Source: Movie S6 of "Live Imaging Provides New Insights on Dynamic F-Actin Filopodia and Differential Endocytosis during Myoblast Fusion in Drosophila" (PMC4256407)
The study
The authors use the dorsal pharyngeal muscles of the living Drosophila embryo to study how myoblasts become multinucleate muscle. Each muscle starts from one founder cell, which becomes a myotube by fusing with fusion-competent myoblasts. These muscles move less during formation than body wall muscles, so cell contacts stay in view longer.

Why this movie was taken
To follow cell membranes over time where a fusion-competent myoblast meets a myotube. The embryo is wild-type, stage 13. Green is membrane-targeted GFP (gap-GFP) driven by twist-Gal4. The embryo also carried mCherry markers for myoblast nuclei and actin, but only the GFP is shown. Single panel, a 3D rendering of three successive confocal Z sections per time point (sections 1 µm apart), made in Imaris; the caption also mentions isosurfacing. Eight frames about 81 s apart, with a printed clock from 0 to 567.66 s. Scale bar 2 µm. Nothing in the frames labels which cell is the myoblast and which the myotube.

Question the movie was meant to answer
Does the membrane-marked signal at and around the contact between the cells change in shape or distribution over time, and if so how, where and when?

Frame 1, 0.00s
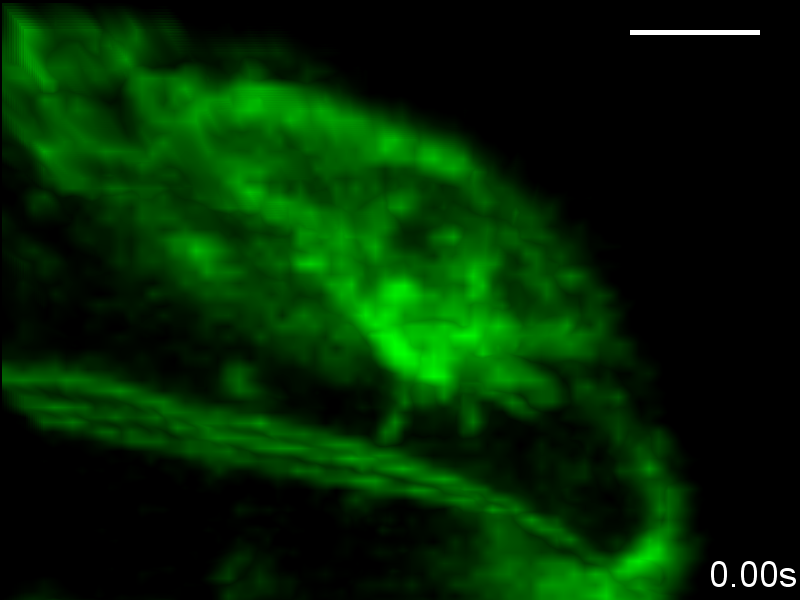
Fusion is being prepared here by two kinds of muscle precursor: a myotube, grown from a single founder cell, and the fusion-competent myoblasts that add their nuclei to it. In Drosophila generally, immunoglobulin-family receptors, such as Duf on the founder side and Sns on the myoblast, hold the partners together. Branched actin then drives myoblast protrusions into the myotube, whose cortex resists, until the bilayers merge and a pore opens (PMC8834112). Twist-Gal4 drives gap-GFP in both partners, so the signal reports where membrane lies or piles up, not whose it is, and it shows neither actin nor cytoplasmic mixing. The movie asks whether membrane at the contact reorganises over about nine minutes.

At the start, membrane is concentrated along one edge of the large upper cell profile, much more than around the rest of its outline. At least two finger-like processes, each under 1 µm long, extend from this edge into an unlabelled space, and one almost touches the smooth membrane band beyond. The upper cell is probably the myoblast: it is oval and sits at the tissue margin, like the marked myoblast in a companion movie. The space, closed off where the outline curves round to meet the band, is then probably myotube cytoplasm rather than a gap, and the band the myotube's far wall. Its fine parallel lines may be one sloping wall seen in three sections. No fusion can be claimed yet.

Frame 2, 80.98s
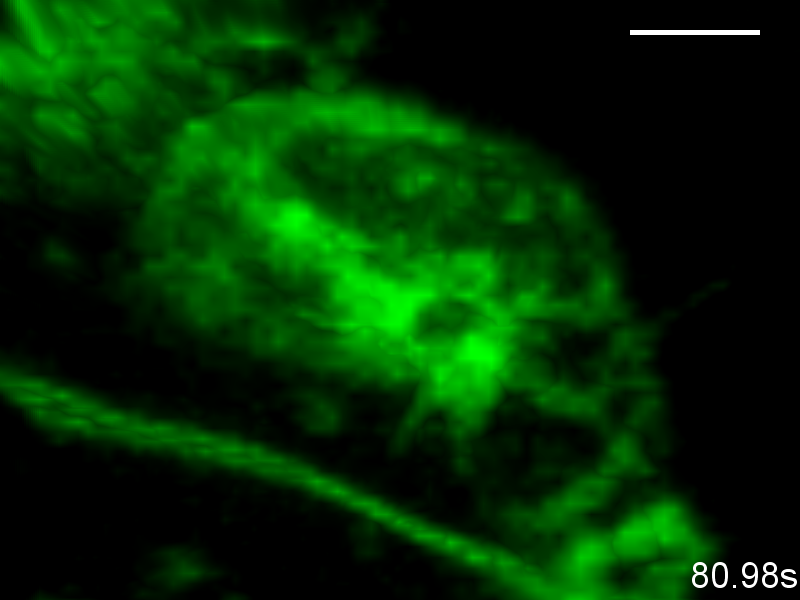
The membrane at the probing edge is being rebuilt within about 80 s, as expected if actin is pushing and folding it, though actin is not shown. The dense patch has opened around a weakly labelled pocket just under 1 µm across, and membrane just beyond it has gathered into a blunt, tapering bulge. Two fine processes still extend from this side; they may be the earlier fingers, now rising from a broader base, or replacements.

The near-touch has been lost, but not because the fingers withdrew. One tip lies about where it was and the other reaches about 0.6 µm deeper into the space, while the facing band now lies about 0.8 µm farther away opposite the tips and looks narrower. A sloping wall shifting in the thin slab, or the myotube widening here, would explain that. If the band is the myotube's far wall, reaching it is not a step toward fusion anyway; the contact that matters lies at the base of the fingers. The pocket is probably a space enclosed by folded membrane or a large vesicle; a fusion pore would need evidence of cytoplasmic continuity. A faint filopodium-like thread now also projects from the cell's outer side, suggesting that protrusion is not confined to this edge.

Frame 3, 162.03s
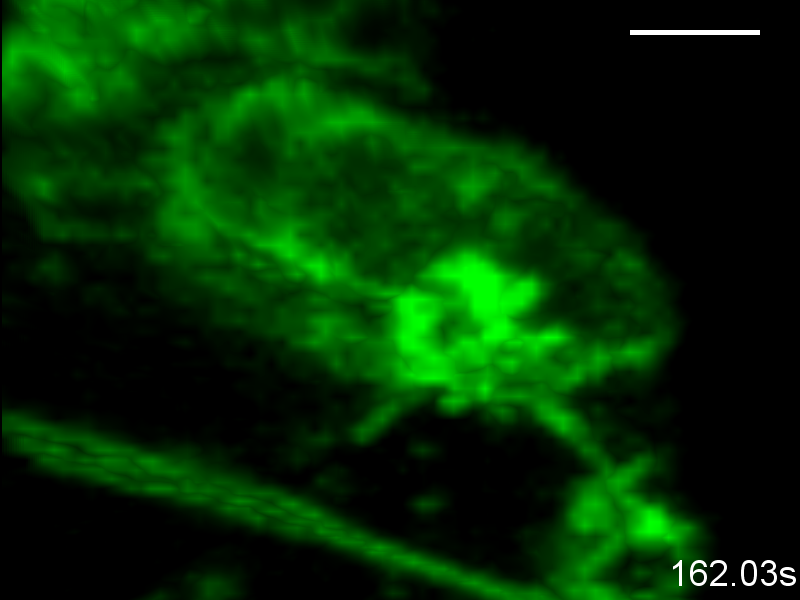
Membrane at the probing edge is being gathered from an elongated patch into a compact, folded cluster about 2 µm across. The dense stretch farther along the edge has thinned to a line, while lobes around the pocket have intensified and push toward the upper cell's interior. The pocket, or a successor, persists but is smaller and more irregular. This suggests local actin-driven folding, or membrane delivery by vesicles, though neither is shown.

The blunt bulge is gone, and one oblique process about 1 µm long remains, clear of the facing band, so these protrusions turn over within about 80 s. A strand now links the cluster's margin to the dense membrane beside the band, partly enclosing the unlabelled space. That strengthens the possibility that the space is cytoplasm, perhaps the myotube's, with the cluster at the true contact. Because the upper cell's outline also shifted, some change may come from cells moving through the slab. Fusion remains unshown.

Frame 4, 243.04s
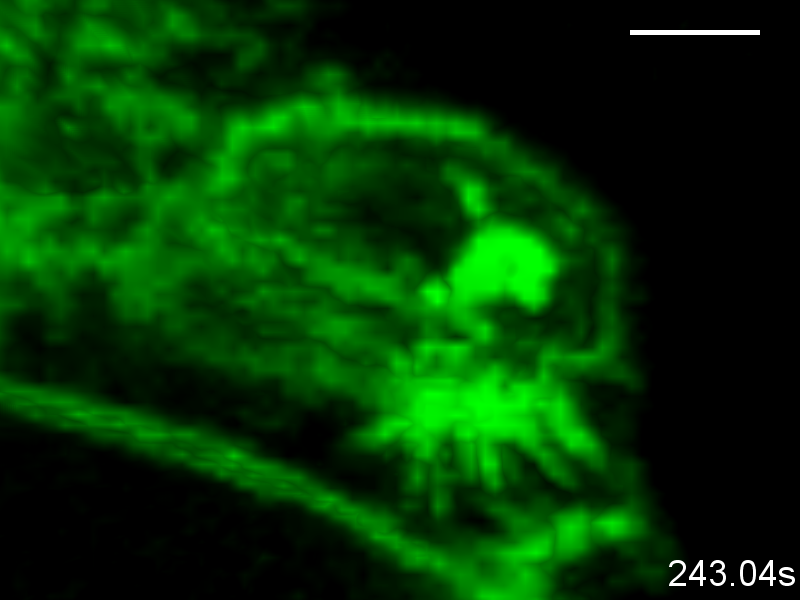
The probing side has switched from a few short-lived processes to a whole array of fingers within about 80 s. At least six now fan from a dense membrane patch toward the facing band, the longest a little over 1 µm, with tips still short of it. Such a coordinated burst fits branched actin and bundled filaments pushing many sites at once, though actin is not shown. If the space is myotube cytoplasm, as seems likely, these are invasive fingers, each presumably pushing the myotube's own membrane ahead of it. Electron microscopy has shown such actin-filled fingers of wild-type myoblasts projecting into founder cells or growing myotubes (PMC5047678). The strand that bordered the space is no longer distinct and fingers lie in its place, so it may itself have been a protrusion; a dimmer margin still closes the space at the tissue edge.

The single cluster has become two: this fringed patch, and a compact mass about 1.6 µm across inside the upper cell's outline. The mass is probably infolded or internalised membrane, but cells shifting through the slab could contribute. The pocket is no longer recognisable, and its loss does not show fusion.

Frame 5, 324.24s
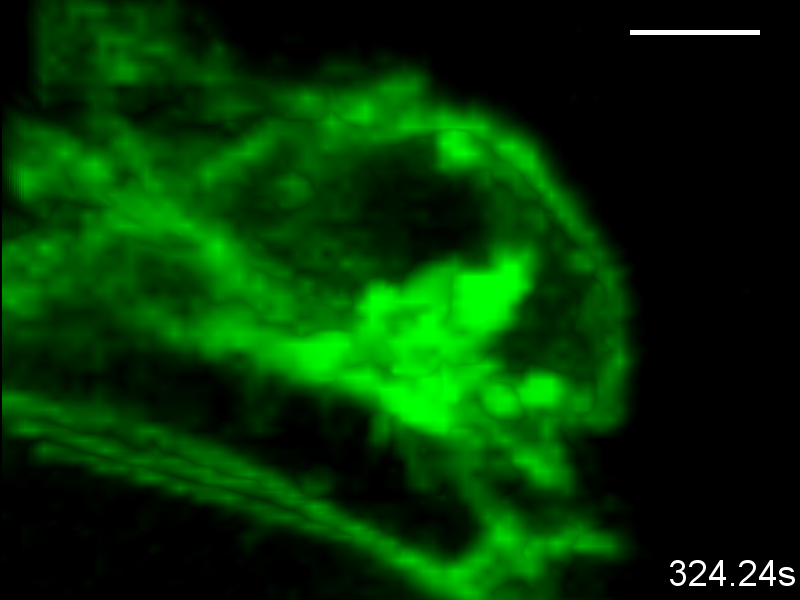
The probing edge has lost most of its fingers within about 80 s, so the burst was transient. Only faint stubs remain where at least six processes fanned out, while membrane is now massed behind the edge, covering more area at high intensity than at any time so far. The inner mass and the fringed patch have become one lobed complex nearly 3 µm across, running from the edge into the upper cell's interior, with another dense patch farther back along the edge. Fingers folding back as their actin support collapses, together with endocytosis, could produce this, but neither is shown, and overlap of different depths could make separate masses look joined.

Two rounded bodies about 0.5 µm wide now lie beside the complex, possibly vesicles or folds seen end-on. A distinct strand again spans from this side to the facing band, closing off the unlabelled space. It may be a finger that has reached the far wall, or the myotube's margin, which would fit the space being the myotube's tip. The membrane between the upper cell and that space is dense and unbroken, so two compartments are still separate in view, and fusion is still not shown.

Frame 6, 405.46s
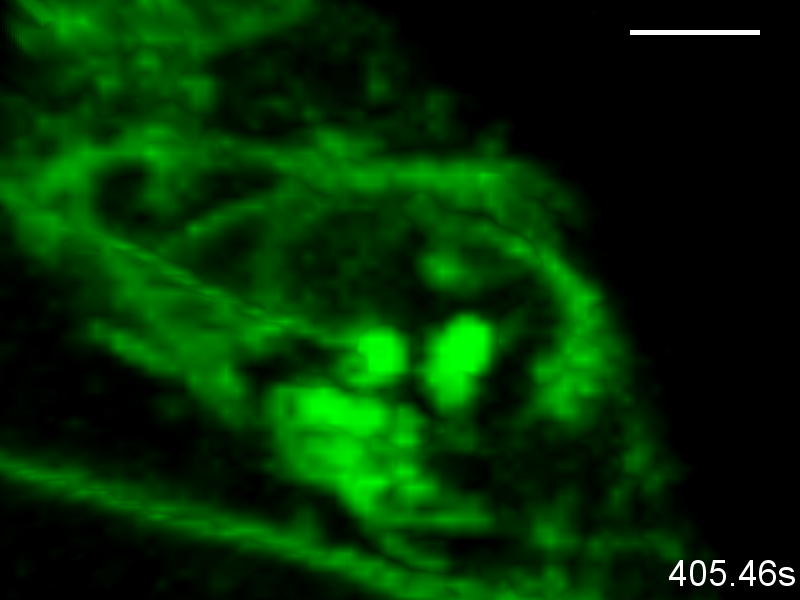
The membrane partition at the contact may be opening: over nearly 2 µm beside the main mass, the dense label that separated the upper cell's interior from the space beyond is gone, and only weak signal lies between them. Within the same 80 s the single lobed complex has resolved into separate bodies. A rounded one about 0.8 µm across and an oval one about 1.5 µm long lie inside the upper cell's outline, while a layered mass over 2 µm wide sits at the edge and bulges toward the facing band. Such quick separation fits a folded partition breaking up, but also loosely joined folds or overlapping depths. The inner bodies are probably internalised or deeply infolded membrane, though an endocytic marker would be needed to tell.

The finger array has not regrown. Instead the edge mass tapers to thin strands that approach, and may touch, the band. The upper outline and the band have both moved the same way by about 0.5 to 0.8 µm. Sideways drift would not erase an edge, but a change of depth could, so this is a candidate breach rather than a demonstrated pore. Without evidence of cytoplasmic mixing, fusion is still not shown.

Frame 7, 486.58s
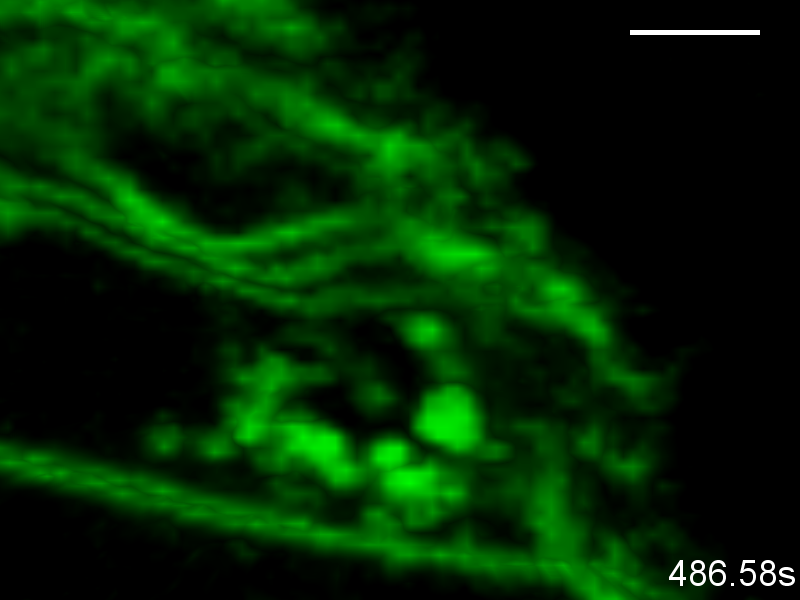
The upper cell no longer exists as a separate oval profile beside the space: its outline at the contact has gone, and one broad compartment lies where the two were. This compartment measures nearly 4 µm from the layered membranes to the band, about twice the earlier width of the space, although the band itself has moved less than 0.4 µm since the last frame. That is what would be expected if the myoblast's cytoplasm has joined the myotube's, and it would follow from the earlier interruption of the partition.

The broad mass beside the band has given way to separate bodies, about 0.5 to 1.4 µm across, loosely ringing an unlabelled area, with a fainter branched remnant at one side. If fusion has occurred, these would be pieces of the old partition and of infolded membrane, left in the shared cytoplasm; bodies that lay inside the myoblast would end up there too. The compartment is bounded by the layered membranes, the band and a dim cross-wall. However, another cell profile now lies beyond the layered membranes. It may be a neighbour, or the same myoblast displaced while a different depth came into view. Without cytoplasmic mixing, fusion is suggested but not shown.

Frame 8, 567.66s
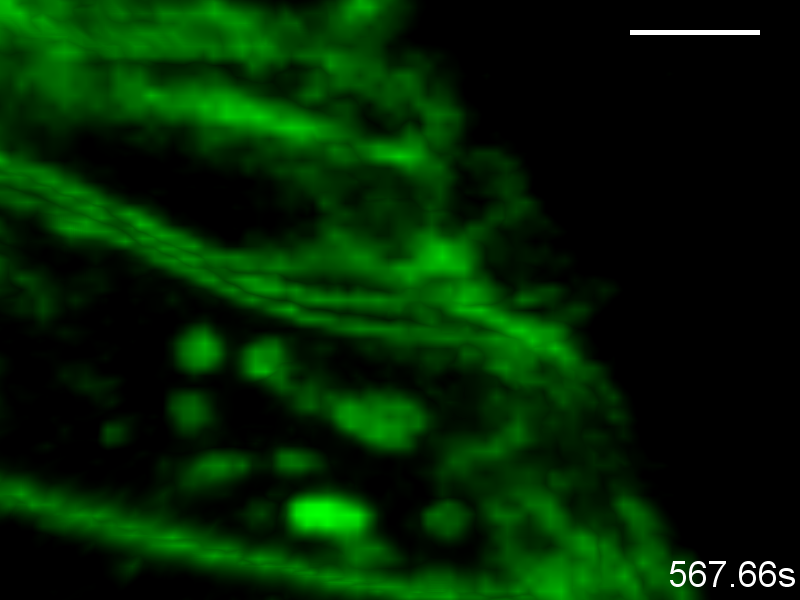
Membrane once massed at the contact is being dispersed and probably cleared: it remains as about nine separate bodies, roughly 0.4 to 1.4 µm across, scattered over about 5 µm. The ring and its branched remnant are gone. Most bodies are dimmer than the earlier masses, and the area of intense label has fallen to about a third within 80 s, although one body beside the band stays bright and a faint strand still trails between two others. The layered membranes and the band run continuously on either side, with no wall between the bodies, so they probably lie in shared cytoplasm.

This resembles a companion movie of the same muscles, in which the actin patch at a contact faded and, within about a minute, membrane-rich bodies lay inside the myotube; its caption calls them debris after a fusion event. So the partition here probably broke up on fusion, leaving membrane for the myotube to take up, though whether it vesiculated or was endocytosed is not shown. Fingers or folds cut end-on in this thin slab, or bodies leaving the slab, could also give dimmer, separate bodies. Over nine minutes, contact membrane went from fingers to folded masses to scattered bodies. That fits fusion, but shifting outlines and no cytoplasmic marker leave it unproven.

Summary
A Drosophila muscle grows as a founder-derived myotube fuses with fusion-competent myoblasts. In other work, adhesion receptors join the partners, myoblast actin pushes protrusions into the myotube, and a fusion pore then opens (PMC8834112). Here gap-GFP marks membrane in both partners. Membrane was concentrated on one edge of the upper cell, probably the myoblast, which sent at least two fingers under 1 µm into an unlabelled space (0 s). The space is probably myotube cytoplasm and the facing band its far wall. By 81–162 s membrane had folded around a pocket and tightened into a cluster about 2 µm across. At 243 s at least six fingers fanned out. By 324 s most had gone and membrane was massed into a lobed complex nearly 3 µm across. At 405 s this had separated into large bodies and the edge beside it was interrupted. By 487 s the upper cell's separate profile was gone, leaving one compartment about twice as wide as the earlier space. Smaller bodies lay in it, and about nine scattered ones remained at 568 s. This sequence fits invasion, fusion between about 324 and 487 s, and break-up of the partition, but cytoplasmic mixing was not shown.

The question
Yes, membrane at the contact changes in both shape and distribution, visibly at every 81 s step. Fingers form and disappear on the side of the upper cell facing the myotube (0–324 s, with most at 243 s). The area of intense label around the contact grows from about 2.4 to 7.7 µm² (0–324 s), then falls to about 0.8 µm² (568 s) as masses break into separate bodies. The band stays continuous. The early remodelling is clear. The late dispersal is less certain, because a thin slab can lose or gain structures, although the band moved less than 0.4 µm between 405 and 487 s while the upper cell's outline disappeared. The movie cannot assign membrane to either partner or show pore opening.

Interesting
First, fingers appeared as a burst at 243 s and were mostly gone at 324 s, just as membrane massed behind them and before the edge was interrupted. The burst may be the last push before fusion. I am moderately sure of the burst, less of the link. Imaging every few seconds with actin, with reduced Arp2/3 or Diaphanous, a formin needed for the actin focus (PMC4546610), would test it.

Second, a weakly labelled pocket just under 1 µm across lay within the dense membrane at 81–162 s. It may hold the myoblast's actin focus, or be a large vesicle. Confidence is low. The actin channel already recorded in this embryo could decide.

Third, the late bodies (0.4–1.4 µm) are probably membrane debris from the partition, as in a companion movie where similar bodies appear in the myotube after the actin patch fades. Fingers cut end-on remain possible. I am fairly sure the bodies are there, less of their origin. Deeper stacks, Rab5 and Rab7 markers, partner-specific membrane labels and a cytoplasmic-mixing reporter, with electron microscopy, would separate these.

